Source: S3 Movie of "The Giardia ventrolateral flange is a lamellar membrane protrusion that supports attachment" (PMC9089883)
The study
The authors identify Flangin, a protein that associates with Giardia actin, and use it as a marker to study the ventrolateral flange, a thin sheet-like membrane protrusion around the edge of the trophozoite, and what it does in the parasite.

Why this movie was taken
It is the time lapse of the live cell analysed by fluorescence recovery after photobleaching (FRAP). Flangin is tagged with mNeonGreen (shown in grey; brighter means more Flangin). The label is in the ventrolateral flange around the cell edge and along the borders of the ventral groove, beside the posterolateral flagella axonemes. A 25 ms stationary pulse of a 488 nm laser bleaches a spot in the flange; its position is not marked in the movie. Single panel, one main cell. The printed clock runs from -1 s (pre-bleach) to 680 s. By the methods, images come every 10 s for the first minute, then at 20, 50 and finally 100 s intervals. No scale bar is shown.

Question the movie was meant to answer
What happens to Flangin fluorescence in the bleached region over time, and does the cell show signs of being alive throughout?

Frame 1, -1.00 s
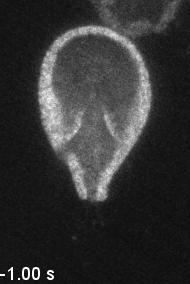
This Giardia trophozoite carries a ventrolateral flange, a thin membrane sheet that skirts the edge of the cell and, in other work, is associated with attachment to surfaces. Flangin, an actin-associated protein, is concentrated in that sheet: mNeonGreen-Flangin forms a nearly continuous band around the rounded anterior and along both flanks to the tapered tail, while the cell body inside holds only a dim signal, probably a cytoplasmic pool plus out-of-focus light. Two short inner arms mark the borders of the ventral groove, beside the posterolateral flagella axonemes, which are themselves unlabelled.

The bleach pulse will destroy fluorescence in a small patch of flange without removing the protein. If Flangin exchanges or diffuses, bright molecules should refill the patch; if it is held in a stable scaffold, the dark mark should persist.

At 1 s before zero, the flange is intact and brightly labelled, broader along one flank than the other. That broader flank has a break toward the tail, probably where a posterolateral flagellum emerges; it predates the pulse, so it is not the bleached spot. The band also opens at the tail tip, where the caudal flagella normally exit. One still image cannot show whether the cell is alive; flagellar or body movement will have to.

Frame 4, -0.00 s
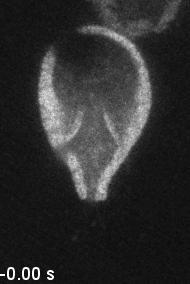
The laser pulse has destroyed the mNeonGreen on Flangin in one stretch of flange, at the anterior shoulder on the broader-flank side. The band was continuous there until 0.33 s before zero and is now dark, with under a tenth of its earlier signal above background. The cell outline and the rest of the flange hold their positions, so this is most likely loss of fluorescence, with the membrane sheet and bleached Flangin still in place.

The surviving flange ends fairly abruptly on both sides of the gap, so little labelled Flangin has moved in by this first post-bleach image. The anterior cell body has also dimmed, fading gradually well beyond the gap: its far side loses about a quarter of its signal, the tail region almost none. That could be a mobile cytoplasmic pool mixing bleached and bright molecules, but the laser light spreading through the cell's depth would look similar.

The posterior cell is already moving. The groove border on the broad-flank side, curved at 1 s before zero, is straighter at 0.67 s before, as the upper end of the tail flange beside it dims. Both are back by 0.33 s before zero, while the opposite groove border stays still. A there-and-back change within 0.67 s, confined to one side, fits a beating posterolateral flagellum and so a living cell, although three images cannot give a beat rate.

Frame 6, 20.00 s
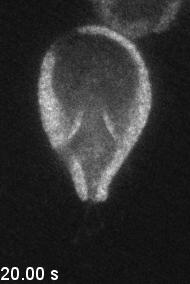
Two Flangin pools now separate by mobility. In the cell body, the darkened anterior has regained about half of its lost brightness relative to the far side by 10 s and roughly three quarters by 20 s, so this pool moves freely, probably as cytoplasmic Flangin diffusing in from unbleached regions. A dark shade still lies beside the gap at 10 s. Mixing of a mobile pool probably accounts for part of the earlier dimming, though laser light reaching through the cell's depth may have contributed.

Flangin in the flange behaves differently: the gap stays open at 20 s and its bright ends have not crept inward. A faint edge has appeared across it, no brighter than the cell body, and it rises along with that body, so it probably reports mobile cytoplasmic Flangin or its out-of-focus light. Freely diffusing protein would have blurred the bright ends, so most flange Flangin is probably held in a stable assembly, although slow exchange over minutes remains possible.

The broad-flank groove border, curved and joined to the flange at 10 s, is straighter and separated from it at 20 s, and the upper end of the nearby tail flange dims. This is the same change seen for one image before the pulse, so the posterolateral flagellum probably still beats and the cell has survived the laser.

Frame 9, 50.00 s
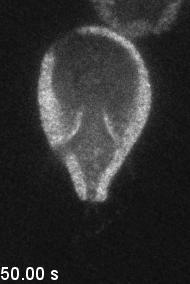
Flangin in the flange is still not exchanging appreciably at 50 s: the bleached stretch remains open, its two bright ends sit where they did at 20 s, and the edge crossing it is no brighter than the cell body. That edge has brightened slightly since 20 s, to about a fifth of the flange's original signal, in step with the last evening-out of the cell body beside it. It therefore probably belongs to the mobile pool, which puts labelled Flangin right next to the gap. The lack of refilling points to slow binding or few free sites in the flange, as well as little sliding along it.

The posterior cell meanwhile keeps moving. The broad-flank groove border, straight and separate at 20 s, lengthens toward the flange and by 50 s is curved and joined to it again, as at 10 s. The adjacent tail flange swings slightly outward. This border changed as much in a third of a second before the bleach, so images 10 s apart probably catch different phases of a fast beat, and the apparently gradual return may be chance sampling. Faint streaks behind the tail also change position, possibly moving caudal flagella. The cell is probably alive, so death is an unlikely explanation for the persistent gap.

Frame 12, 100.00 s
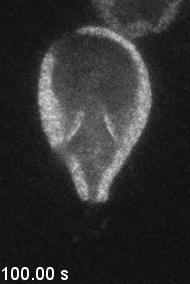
Flange Flangin remains locked in place at 100 s. The two bright ends still face each other across the bleached stretch without converging, and the faint edge between them has stayed level since 50 s, no brighter than the cell body. Exchange with a half-time of tens of seconds should have partly refilled the gap by now, so most molecules probably stay bound for minutes or longer.

The posterior cell has moved again. The broad-flank groove border stays curved and joined to the flange through 80 s, then is straight and separate at 100 s, as at 20 s and briefly before the pulse, while the adjacent tail flange looks narrower and more ragged at its upper end. The border and the tail flange have now changed together three times, which suggests one structure moving both, probably the posterolateral flagellum between them, and so a living cell. Images 20 s apart cannot give a beat rate. The groove border on the other side barely moves.

The flange and groove border therefore flex near the flagellum, while the bleached mark stays in place: a scaffold can probably be pliable without exchanging its Flangin quickly.

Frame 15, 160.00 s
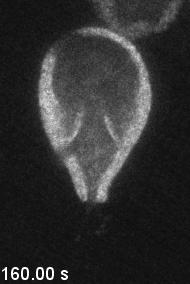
Flangin in the flange still has not measurably recovered at 160 s. The bleached stretch remains open and its faint edge is still about as dim as the cell body. The bright end nearest the anterior tip looks slightly softer, but this is too small to separate from focus or noise. Stable retention over minutes is now better supported, though very slow exchange is not excluded.

The posterior flange keeps flexing. The groove border on the broad-flank side rejoins the flange by 120 s, straightens somewhat at 140 s, then bends into a deep hook at 160 s. At 140 s the tail flange on that side also shows a dark break near the tip, which closes by 160 s. Flangin this stable is unlikely to leave and return so fast, so the sheet probably tilted out of focus or moved during the exposure, pushed by a flagellum. That reversible break contrasts with the lasting bleached gap, and the continuing irregular movement fits a living cell.

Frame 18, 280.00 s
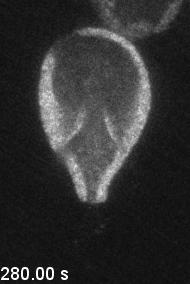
Flangin in the flange is still held in place almost five minutes after the bleach. The gap at the anterior shoulder stays open through 280 s, its two bright ends sit where they did at 160 s, and the faint edge between them is no brighter than the cell body. The slight softening of the anterior end noted at 160 s has not progressed, so it was probably focus or noise. Any exchange must be very slow, or limited to a small fraction of the molecules.

The posterior cell keeps changing shape. The broad-flank groove border relaxes from its deep hook through 180 s into a straighter diagonal by 230 s, still joined to the flange. By 280 s the opposite flank, nearly straight before, bends inward below its groove border, and the broad-flank tail flange looks narrower. Flagellar forces probably now deform both sides, consistent with a living cell, though a slight tilt could contribute.

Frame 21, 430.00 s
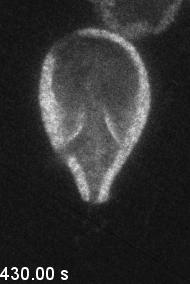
Flangin in the flange shows no clear recovery seven minutes after the bleach. The gap at the anterior shoulder stays open through 430 s, and its faint edge remains about as dim as the cell body. A half-time of a few minutes would have refilled much of it by now, so most molecules are probably bound for longer. The mark has also not travelled along the cell edge or inward. In the lamellipodia of many other cells, by contrast, actin flows inward and turns over within minutes. Giardia lacks all the canonical actin-binding proteins [PMC8552679], so its flange need not be built or renewed like a lamellipodium, and the stationary mark suggests a standing scaffold.

The cell still moves gently. The broad-flank groove border bows from a diagonal into a curve by 330 s and stays curved. The opposite border, stopping short of the flange at 330 s, reaches it by 430 s, as the tail tip shifts slightly toward that side. Continued flagellar beating fits this, though a small tilt could contribute.

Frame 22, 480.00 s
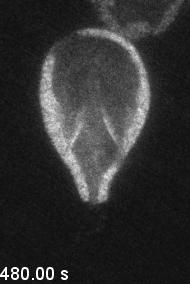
The posterior flange is being bent on both flanks, and its gaps behave nothing like the bleached one. Between 430 and 480 s the broad-flank break toward the tail closes into a continuous band, and that side's groove border straightens from a curve. Over the same interval the opposite flank, continuous before, kinks inward and dims to a short break just below its groove border.

Flangin that has not refilled the anterior gap in eight minutes is unlikely to switch places this quickly. More likely, the sheet is lifted or folded in and out of focus near the sites where the posterolateral flagella emerge. The broad-flank break first read as a probable flagellar exit is therefore not a fixed opening, though its position still fits one. One flank coming into focus as the other leaves it is what a roll would produce, but the anterior rim keeps its brightness and nearly its outline, so the cell more likely twists in its posterior part than rolls as a whole. Flagella pushing on the tail could do this. The change alone does not prove active movement, and the earlier sub-second movement is better evidence that the cell was alive.

The bleached stretch stays open, its bright ends unmoved, so bending the flange does not detectably loosen its Flangin.

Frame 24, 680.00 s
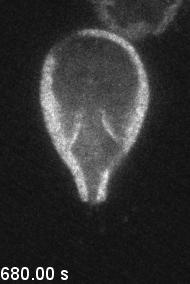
Flangin in the flange remains in place to the end of the record: more than eleven minutes after the bleach, the gap at the anterior shoulder is still open, its bright ends have not converged, and the faint edge between them has stayed near a fifth of the original signal since the first minute, below the cell body beside it. Most molecules therefore probably stay bound for well over ten minutes. This points to a long-lived scaffold, although Flangin alone cannot show whether the associated actin is equally stable.

The posterior cell is still changing shape. The groove border opposite the broad flank, fairly straight at 480 s, bows by 680 s and stops just short of the flange, while the broad-flank border stays fairly straight and turns slightly steeper. Below the bowed border, the dim stretch, little changed at 580 s, has lengthened by about half as the cell edge there draws inward, but a faint band still spans it, so the sheet is probably tilted or folded rather than lost. Unlike the earlier breaks, this one has not reversed, so a sustained bend or slight roll is possible. These late, one-way changes fit a living cell but are weaker evidence for one than the earlier reversible movement.

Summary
The Giardia trophozoite holds Flangin in two pools with very different mobility. Most of the bright signal lies in the ventrolateral flange, a thin membrane sheet around the cell edge, and along the ventral groove borders. A dim pool fills the cell body.

The laser pulse at 0 s destroyed fluorescence at one anterior shoulder of the flange and dimmed the nearby cell body. The body regained about half of its lost evenness by 10 s and nearly all by about a minute, as expected of a mobile cytoplasmic pool. The flange did not refill: its gap stayed open at 20, 160, 430 and 680 s, with its bright ends essentially in place. Flangin therefore probably sits in a long-lived scaffold, with little exchange, sliding or flow.

The scaffold still bends. The broad-flank groove border straightened and re-curved within 0.67 s before the pulse and kept switching afterwards (10–160 s). By 480 s a posterior break had closed on that flank as the opposite flank kinked and dimmed. Beating posterolateral flagella probably drive the early changes; the late one could also be a twist or roll.

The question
Flangin fluorescence in the bleached flange does not recover over 680 s. A faint edge across the gap rises from about 6% to 20% of the original signal in the first minute, in step with the cell body, and then stays nearly level, so it is probably the mobile pool or its out-of-focus light. Unbleached flange on the far anterior side stays within about 5% of its first post-bleach level, so imaging bleach is unlikely to hide a large recovery. A change of a few percent would need raw intensities and more cells.

The cell is probably alive. The strongest evidence is fast, reversible, one-sided movement of the groove border just before the pulse, with the same postures recurring at 20 and 100 s. This answer is partial after about 160 s, because the late images are sparse, their changes do not reverse, and tilt could contribute.

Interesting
1. The posterior flange break appears to switch flanks: it closes on the broad flank by 480 s while the other flank dims, still so at 680 s. Flagella could be lifting the sheet, or the tail could be twisting or rolling, which would naturally bring one flank into focus as the other leaves it. I am moderately confident it is not Flangin turnover. Fast three-dimensional imaging with membrane and axoneme markers would test this.

2. Cell-body fluorescence evens out within about a minute while the flange gap persists. Mobile Flangin may be unable to join a finished flange, perhaps because binding sites are full. The mobility difference is fairly certain, the cause speculative. The hold is probably regulated: in the paper's division movie, a dividing cell's bright Flangin rim gives way to diffuse cell-body signal within a few minutes. Photoconverting cytoplasmic Flangin, or inducing a second-colour copy, would show where new molecules enter, including during flange regrowth after division.

3. The flange is broader on one flank, and that side's groove border moves more early on. This could reflect fixed left-right asymmetry or simply tilt; confidence is low. Measuring flange width and movement in many oriented cells would decide.

